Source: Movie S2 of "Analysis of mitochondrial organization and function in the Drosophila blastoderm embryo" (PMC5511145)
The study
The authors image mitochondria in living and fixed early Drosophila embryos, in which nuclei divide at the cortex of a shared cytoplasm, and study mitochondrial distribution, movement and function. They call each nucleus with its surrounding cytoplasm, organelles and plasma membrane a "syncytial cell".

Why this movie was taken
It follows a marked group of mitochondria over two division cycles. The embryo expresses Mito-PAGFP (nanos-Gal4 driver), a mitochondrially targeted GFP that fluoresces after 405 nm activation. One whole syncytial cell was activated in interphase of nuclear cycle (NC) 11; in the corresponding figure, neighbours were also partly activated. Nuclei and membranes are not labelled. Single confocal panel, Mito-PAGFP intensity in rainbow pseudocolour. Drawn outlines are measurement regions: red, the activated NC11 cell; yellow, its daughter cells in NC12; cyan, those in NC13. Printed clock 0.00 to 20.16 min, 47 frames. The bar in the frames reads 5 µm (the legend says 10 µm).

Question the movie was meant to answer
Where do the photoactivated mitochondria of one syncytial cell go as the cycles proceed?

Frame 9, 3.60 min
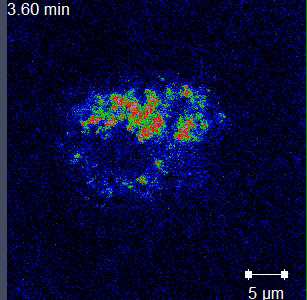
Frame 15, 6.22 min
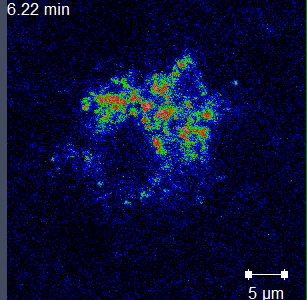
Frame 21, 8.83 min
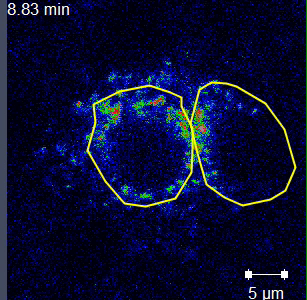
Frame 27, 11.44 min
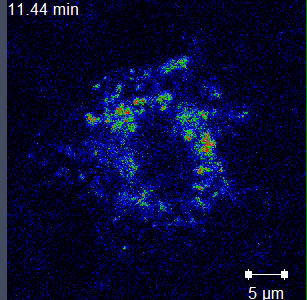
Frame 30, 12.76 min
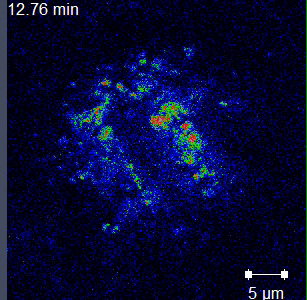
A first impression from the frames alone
In both divisions, the open end of the mitochondrial ring becomes the territory with fewer visible mitochondria. Seen: the NC11 ring lacks mitochondria at one flank, and the daughter on that side later has mitochondria mainly along its sister border. In NC12 the ring thins at one end of the long excluded zone (about 11.9 to 12.8 min), and the territory forming there has a patchy, faint rim at 18.42 min, while the one at the capped end is better supplied. Inference: mitochondria are divided according to where they lie around the spindle, with little mixing, so asymmetry at one pole would pass to the daughters and compound. Uneven activation could explain the first case, but not simply the second. Two events in one plane may coincide by chance.

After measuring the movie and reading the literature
Marked mitochondria stay on their side at division
In one division of one fly embryo (1 of 2 divisions examined), the glowing mitochondria lay mainly on one side of the nucleus and the daughter there kept about twice as much signal as its sister, which fits a rule the authors already report; whether total mitochondria are shared unequally was not tested.

What could not be tested comes first. Only marked mitochondria are visible, so a dark flank may hold unmarked mitochondria or few. Nuclei and spindles are unlabelled, so axes and sister pairs are inferred, and everything is in one plane.

In the early fly embryo, nuclei divide in shared cytoplasm while each keeps mitochondria around it. The first reader saw the side of the ring without signal become the poorly supplied daughter in two divisions. I confirm one of two.

In the first division, the eastern and south-eastern sectors read 9-10 units in the first marked frame, the north-western 130. Afterwards the left daughter holds about half of the visible signal and the right 21-25%, nearly all of it along the sister border: 47-56 in its western third, 3.5-5 elsewhere.

The second division is not robust. One end of the elongated dark zone is 1.3-3.3 times richer, depending on the assumed axis, and by 18 min the upper-left territory averages about twice the bottom one. But the ratio was 0.94-1.04 at 14.5-14.9 min and rose later. Small shifts of the outlines span 0.8-5.8, and the unevenness before division is milder than is typical where all mitochondria are labelled.

The best explanation is that marked mitochondria keep their lateral place and go to whichever daughter forms there. Why the mark was lopsided is open. Uneven activation is likeliest. However, Movie S4, with all mitochondria labelled, often has uneven rings in one plane: 1-8 of 15-21 nuclei per frame in frames 1-7 have a poorest-to-richest sector ratio below 0.15, against 0.11-0.13 in the activated cell. I therefore withdraw a by-eye claim that S4 lacks such gaps. Whether such gaps are inherited was tested with only nine tentative spindles and no positive control, and is undecided.

The source paper already states the rule: a cell activated on one side of the spindle passes its marked mitochondria to the daughter on that side. Fig. S2B-C plots it, about 0.95 against 0.1, N = 4, and Fig. 2I draws it. Figs 1 and 7 add nothing on partitioning.

What remains is small. Movie S2, captioned as equal distribution, shows about a two-to-one split between NC12 sisters in this plane, closer to Fig. S2 than to Fig. 2K. Compounding inequality of total mitochondria is neither shown nor excluded. Whole-volume counts with labelled spindles would decide it.

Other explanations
1. The gap is a real local scarcity of mitochondria in this plane: about 0.3 as the cause of the first gap. For: in S4 the poorest/richest sector ratio around single nuclei has a median of 0.19-0.42 in NC12 frames 1-7, and 1-8 of 15-21 nuclei per frame fall below 0.15; the activated cell reads 0.11-0.13. S1 rings after whole-cell activation are also uneven (E 23-35 against SW 86-117). Against: the activated cell lies at the extreme of the S4 range (opposite sectors below 0.15 in 0-3 of 15-21 nuclei per frame); S4's ratios depend on the background chosen and a narrow annulus. This rival does not by itself give heritable inequality.
2. That scarcity is inherited and compounds: about 0.05. My S4 test (9 tentative pairs, frame 7 against frames 9 and 10) gave rho 0.03 to 0.38, not significant, with no positive control: inconclusive.
3. Focus, tilt or apico-basal movement: about 0.15 for the first gap, about 0.4 for the second case. For: mitochondria move apico-basally and density varies strongly with depth; the second imbalance grew after division while visible signal fell from 574,000 to 466,000.
4. Chance or placement of outlines for the second case: about 0.4; ratio spans 0.8-5.8 under shifts.

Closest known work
PMC5511145 (source, opened): nearest. Same rule, organism, probe and the same NC11 to NC12 division. Left as new: only the unremarked inequality in Movie S2, and a second-division case that my measurements do not establish.
PMC12339001 (opened, passages only): Drp1-depleted mouse zygotes lose uniform angular placement of mitochondria around the spindle and inherit them unequally; normal partitioning is described as largely passive. Differs in species, perturbation, and measurement of total mitochondria and mtDNA.
PMC4228054 (not opened, abstract opening): Myo19 and symmetric partitioning.
PMC12706016 (not opened, abstract opening): unequal mitochondrial segregation in chick neural progenitors.

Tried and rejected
Withdrawn: my earlier by-eye statement that Movie S4 shows no comparable one-sided emptiness. Measured, S4 rings are often uneven in one plane. Inconclusive: S4 pole-to-daughter test, 9 tentative pairs, no positive control. Automatic segmentation of the NC12 dark zone was unstable, so a range of assumed axes was used. First extraction of red and yellow outlines failed, redone in a check. Three searches found no paper following this over two syncytial divisions.

